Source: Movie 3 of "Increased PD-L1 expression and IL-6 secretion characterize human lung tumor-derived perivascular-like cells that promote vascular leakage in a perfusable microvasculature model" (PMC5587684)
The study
The authors sort mesenchymal, pericyte-like cells from human non-small cell lung tumors and from matched uninvolved lung of the same patients, compare their markers and secreted cytokines, and test how they support microvessels grown on a microfluidic chip.

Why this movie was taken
It is one of a pair of dye recordings, one per cell source; this one uses tumor-derived cells. Human umbilical vein endothelial cells were mixed with the patient cells in fibrin gel in a round central chamber (2.4 mm across, with entrances between pillars). Side chambers hold patient cells only. On day 7, RITC-labelled 70 kDa dextran was added to one reservoir and flowed towards the network. Greyscale is dextran fluorescence (brighter means more dye); the cells themselves are not labelled. Single panel, fluorescence microscope. The methods give one image every 10 s for up to 10 min; no clock is printed and the exact timing of this file is unsure. Scale bar 250 µm.

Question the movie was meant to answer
Where does the dextran go over time, and how does its signal change inside the vessels and in the surrounding gel?

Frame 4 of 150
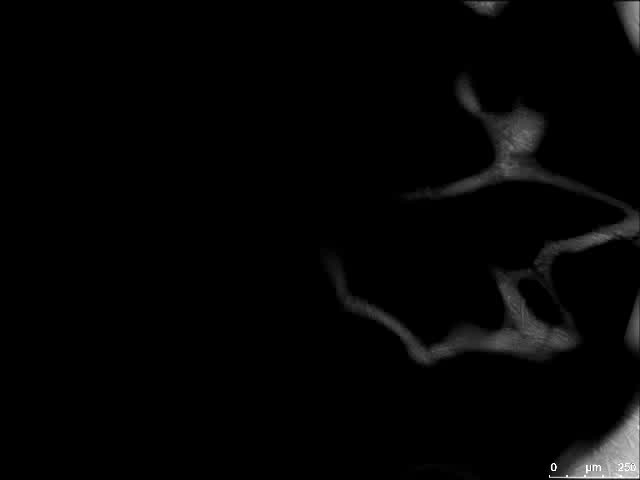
Endothelial cells from umbilical vein have assembled in fibrin into hollow, branching tubes, and the tumor-derived pericyte-like cells mixed in with them should influence how wide, stable and tight those tubes become. Because neither cell type is labelled, only dextran-filled space is visible. At 70 kDa the tracer is close to albumin in size, and in other endothelia it is largely held back by sealed junctions. The experiment therefore probes two things: whether lumens connect to the reservoir, and whether their walls retain dextran or let it escape into the gel.

Perfusion has already begun. Dextran is strongest in the areas at the inlet side, probably the feeding channel or its entrances, and weaker in connected vessels reaching roughly 0.9 mm inward. These lumens are irregular: tubes of about 30–50 µm join at branch points, thin to narrow links, and open into a sac-like dilation about 150 µm across. Such rapid entry along defined paths fits pressure-driven flow through open lumens rather than diffusion through fibrin. The fading ends may be advancing fronts, blind tips or vessels leaving focus. The gel is still dark beside the filled vessels, so no leak is detectable yet, and the dark far side may hold unfilled vessels.

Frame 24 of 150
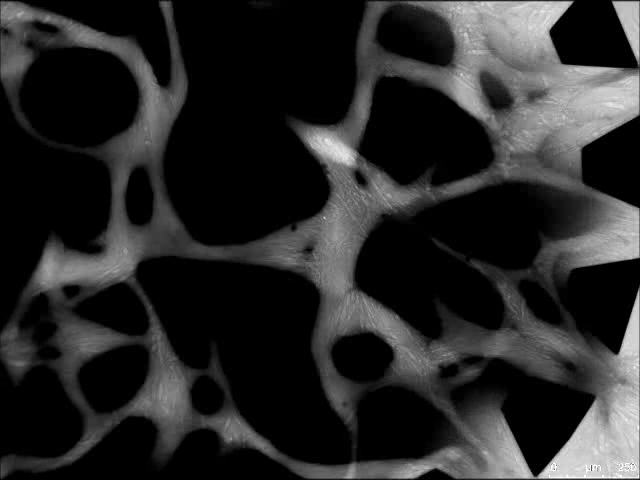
The endothelial tubes prove to be one connected, perfusable plexus: dextran crosses most of the roughly 1.8 mm field by frame 6, the very next image after first entry, and fills most remaining branches by frame 11. The fading ends seen earlier were therefore mostly advancing fronts. If images are 10 s apart, dye ran at least about 0.9 mm in that interval. Diffusion of a 70 kDa tracer would be far too slow, so pressure-driven flow through open lumens carried it. The vessels vary from thin links to broad, sheet-like hubs; brighter segments are probably deeper lumens, since widefield signal grows with dye depth.

After that, lumen signal changes little, while a slower process continues at the inlet. Dextran spreads between the pillars with soft, graded fronts, and by frame 24 gel pockets enclosed by nearby vessels have begun to grey. Gel around the interior vessels stays dark with crisp borders. That pattern suggests dye seeping from incompletely sealed entrances, though leakier vessels near the inlet could contribute. Interior walls so far retain dextran.

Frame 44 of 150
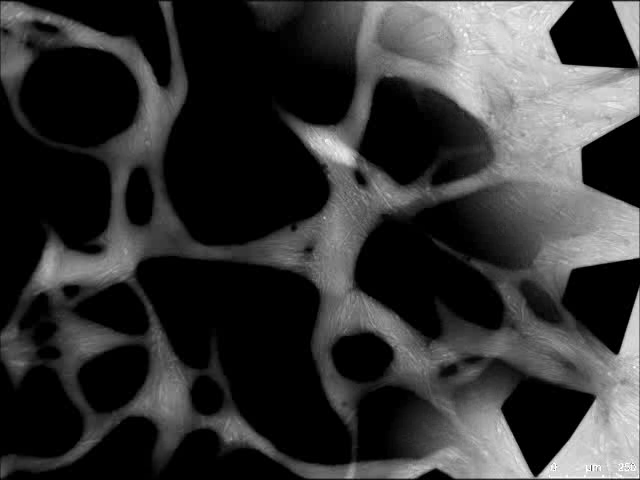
Dextran is now invading the fibrin from the inlet side, while the interior and distal lumens hold a steady signal. In the wedge-shaped gel pocket opening toward the pillars, a soft front advances roughly 250–300 µm inward, brightest at its inlet end. This favours entry through the unsealed entrance over uniform leakage from the flanking vessels. At 10 s per image (about 4 s per frame) that is about 3 µm/s, and the front slows far less than a purely diffusive one would, so interstitial flow probably assists. Small pockets nearest the inlet almost match their surroundings. The inlet-side vessels themselves brighten as the gel beside them loads, probably because dye now also lies above and below them.

Farther in, a larger enclosed pocket acquires a faint haze along its inlet-facing wall from about frame 34, and gel beyond the upper branch greys from about the same time. Here leakage across endothelium is possible, but dye could also pass above or below the vessels.

A thin connection crossing the enclosed pocket gradually fills from its inlet-facing wall, and pointed vessel tips lengthen slightly, probably as dye creeps into poorly perfused lumens rather than by sprouting. Gel around the distal vessels stays dark, so those walls still retain dextran detectably well.

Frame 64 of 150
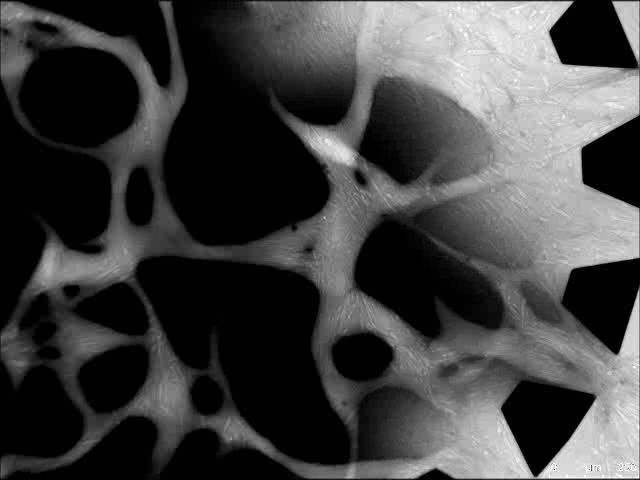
Dextran keeps loading the fibrin on the inlet side while interior and distal lumens hold their signal, so the gel is the compartment that is changing. Inlet-side vessels do brighten, but together with the gel around them, which already outshines what their lumens showed at first filling. Dye filling the full depth of gel above and below them explains that better than a richer lumen.

The wedge-shaped pocket has brightened to its inner tip, and the enclosed pocket has turned from a faint haze into a smooth gradient that falls away from its inlet-facing wall. The gel next to that pocket's inner walls is still darkest, although those vessels are also full of dye. This argues against uniform leakage and for a strong inlet-side source, either leaky inlet vessels or dye passing above or below them.

Past the upper branch, a soft front moves roughly 200 µm farther into the gel, apparently from beyond the field's edge. In contrast, thin vessels still separate grey gel from nearly black gel, notably beside the wedge and the lowest pocket. Their walls probably slow interstitial spread, or their flow carries dye away. The connection inside the enclosed pocket loses contrast as the gel around it brightens. Distal gel remains dark.

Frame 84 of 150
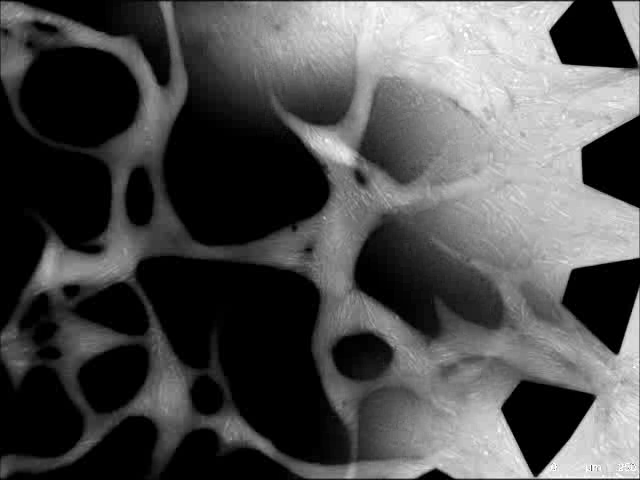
Dextran in the fibrin now gets past vessels that had been holding it back, while interior and distal lumens stay nearly steady and inlet-side vessels go on brightening with the gel around them. The nearly black pocket beside the wedge fills with a gradient falling away from the inlet, and the thin vessel between them fades into equally bright gel. The barrier effect noted at frame 64 was therefore a delay, not a seal: dye probably seeps across this vessel's wall or passes above or below it.

The small round pocket, fully ringed by filled vessels, greys from its inlet-facing lower side from about frame 71, and gel just beyond the lowest pocket follows at about the same time. The upper front advances another 100–200 µm to the next vessel, and a faint haze appears beyond it.

Yet gel along the wall of the broad trunk below the brightest dilation stays black, as does distal gel beside full lumens. Gel loading thus still follows distance from the inlet rather than local lumen signal, favouring interstitial spread over general wall leakage.

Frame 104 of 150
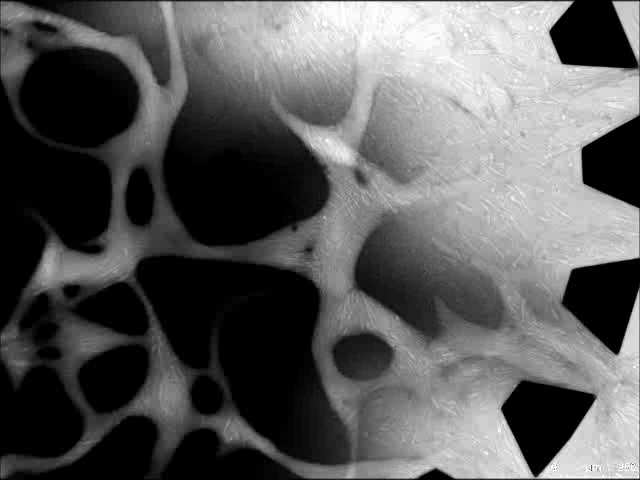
Dextran keeps loading the fibrin while distal lumen signal stays nearly steady, and the front now enters the large interior pocket behind the brightest dilation. From the upper side it advances roughly 70–120 µm, and from about frame 94 a much fainter haze also lines the wall of the broad trunk just below the dilation, leaving the pocket's centre darkest. A haze hugging the wall is the first hint of dye crossing an interior vessel wall, although dye passing over or under the vessel could look the same. The trunk itself starts to brighten in step with the gel beside it, which fits dye collecting above or below it. The inlet-side spread still dominates.

The round pocket and the pocket beside the wedge brighten together, and the vessel at the wedge's lower edge loses contrast because the gel around it now holds nearly as much signal. Beyond the lowest pocket, haze widens along the inner side of the neighbouring vessel. Past the distal vessel at the upper side, gel brightens clearly, and by frame 104 the first faint haze reaches the distal round pocket from there.

In the adjoining lower pocket, a fine blind branch becomes visible as a longer, curved arc, from about 0.2 to 0.35 mm, probably dye creeping along a narrow lumen. Other gel between the farthest vessels remains dark, so those walls still hold dextran back detectably well.

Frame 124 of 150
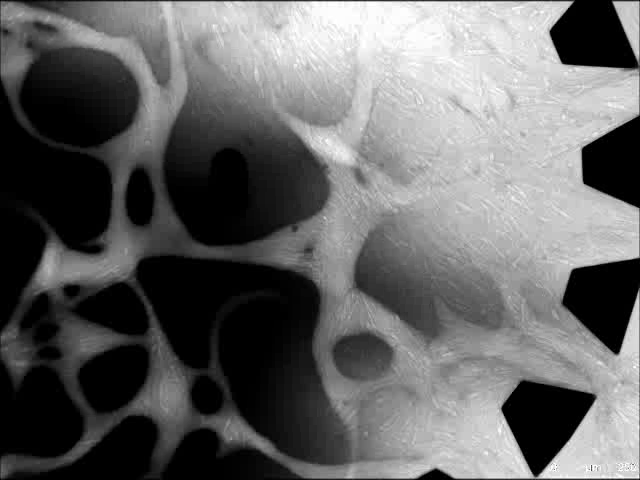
Dextran now loads the large interior pocket from two sides: the upper front moves deeper into the fibrin, and the haze along the broad trunk's wall strengthens and widens to meet it. That wall haze could be local leakage, but the trunk's own signal rises along with it, as expected if dye is also spreading above or below the vessel, so the route stays unsettled. Distal lumen signal stays nearly steady.

As this gel brightens, a straight-sided, round-ended body roughly 100 by 200 µm stands out black inside it and keeps its outline from about frame 111. A fixed border and signal as low as the pillars suggest something that excludes dextran, probably a moulded post or other solid feature, though display clipping may sharpen its edge. Gel on its distal side lags behind gel on its inlet side, so it may also shield what lies behind it.

The distal round pocket, ringed by filled vessels, greys further, mainly from its upper side, where the gel outside is heavily loaded, so distal retention is no longer complete. Yet the small slit-like pocket and much of the neighbouring distal gel remain black, so the walls there still hold dextran back. In the lower pocket, haze spreads inward, and the curved blind branch becomes clearer and slightly longer, consistent with slow filling.

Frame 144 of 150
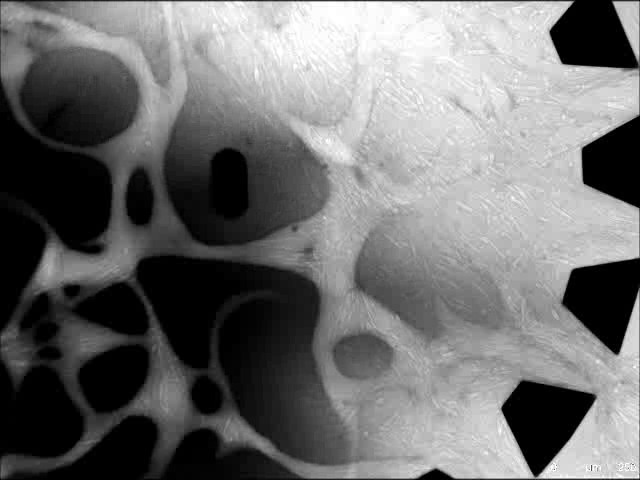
Dextran keeps spreading into the fibrin while the farthest lumens barely change; interior vessels bordering the loaded gel, by contrast, continue to brighten with it. In the large interior pocket, the upper front and the trunk-wall haze have merged. Gel between the black body and the farther, distal-side vessel stays darkest although that vessel is full, so it adds little dye here. Higher up, where the body is not in the way, gel along the same vessel has greyed well, so the dark patch may be shielded by the body or simply farthest from the source, rather than showing a tighter wall. The body still excludes dye as completely as the pillars.

The distal round pocket greys further from above, leaving a narrow, straight dark streak about 0.1 mm long near its lower wall. Its fixed position as the gel around it fills suggests something that excludes dye, perhaps an unperfused lumen or solid object. The slit-like pocket begins to grey faintly at its upper end. In the lower pocket, haze reaches the curved branch and passes round its tip, while gel on the branch's distal side stays black; that thin vessel probably delays interstitial spread, as others did earlier. The enclosed inlet-side pocket approaches its surroundings and its gradient flattens. Most of the farthest gel pockets remain black, so retention there persists.

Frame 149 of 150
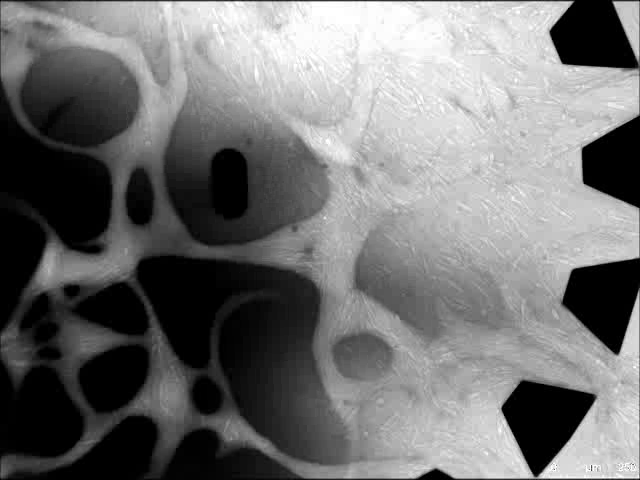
Dextran continues its slow spread through the fibrin with no new route opening. Over these few frames lumen signal changes little: the farthest vessels hold steady, probably because inflow replaces what escapes, while vessels beside loaded gel brighten slightly with it. In the large interior pocket, gel brightens slightly on the upper and inlet-facing sides but stays darkest behind the black body, toward the distal-side vessel. The enclosed inlet-side pocket now nearly matches its surroundings, so little gradient remains there to drive diffusion.

The distal round pocket also greys, and its dark streak keeps its place and straight edges. The slit-like pocket greys a little more at its upper end.

The recording ends with two zones: inlet-side gel heavily loaded, and most distal pockets still black beside full vessels. Endothelial retention may therefore be uneven, but gel loading largely reflects entry from the inlet side. This movie alone cannot attribute local leakiness to the tumor-derived cells.

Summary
Endothelial cells, mixed with tumor-derived pericyte-like cells, have built a connected, perfusable plexus in fibrin. In frame 4, dextran had entered only vessels near the inlet. It crossed most of the field by frame 6 and filled most branches by frame 11, too fast for diffusion, so flow through open lumens carried it. Distal lumen signal then changed little.

A slower process followed in the gel. Dextran entered between the pillars by frame 24, invaded inlet-side pockets by frame 44 at about 3 µm/s, and passed vessels that had delayed it by frame 84. It reached the large interior pocket's trunk-side wall from about frame 94 and the distal round pocket by about frame 104. By frame 149, inlet-side gel had merged with its vessels at more than twice their first-filled signal, while many distal pockets stayed black beside full lumens. Interstitial spread from the inlet side therefore dominates, with possible local leakage. The 150 frames hold 60 distinct images, each repeated two or three times; at 10 s per image this is the stated 10 min, or about 4 s per frame.

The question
Largely answered for where the dye goes. Dextran first follows the lumens (frames 4–11), then loads the gel from the inlet side (frames 24–149). Distal lumen signal stays nearly steady. Inlet-side vessels, and later interior ones, brighten and lose contrast as gel around, and probably above and below, them loads. Frames 44, 84 and 124 show the advancing fronts, and frame 149 shows loaded inlet gel beside still-black distal pockets.

The movie does not measure wall permeability, because inlet seepage, out-of-plane dye and leakage overlap, and gel that looks black may hold dye below the display threshold. In the matched recording with normal pericytes, lumens fill about as fast, but most gel stays close to black to the end and only pockets by the entrances grey clearly. That contrast fits a leakier tumor-derived network. Yet it is one chip each with unknown display scaling, and the entrances there look better spanned by vessels, so sealing of the entrances could explain much of it.

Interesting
1. Retention may differ between vessels. From about frame 94, haze lines the broad trunk's wall, while many distal vessels keep black gel beside them. Junctions or pericyte coverage may vary. Confidence is low, since the trunk brightens together with the gel, as expected if dye passes above or below it. Confocal dextran imaging, then VE-cadherin and pericyte staining of the same vessels, would test this.

2. A curved blind branch in the lower pocket fills slowly, its visible length growing from about 0.2 mm at frame 84 to 0.4 mm by frame 124, and later has grey gel on one side and black on the other. It may be a poorly perfused lumen that slows interstitial spread. Slow filling is likely; the barrier role is less certain. Endothelial labelling and bleaching a spot of dextran inside it would test both.

3. Fine, aligned, spindle-like streaks appear in dye-loaded areas (frames 44–149). They could be dextran bound to, taken up by or pooled around elongated stromal or endothelial cells. Their identity is a guess. Cell-specific labels, washout and imaging at 4 °C would separate uptake from trapping.

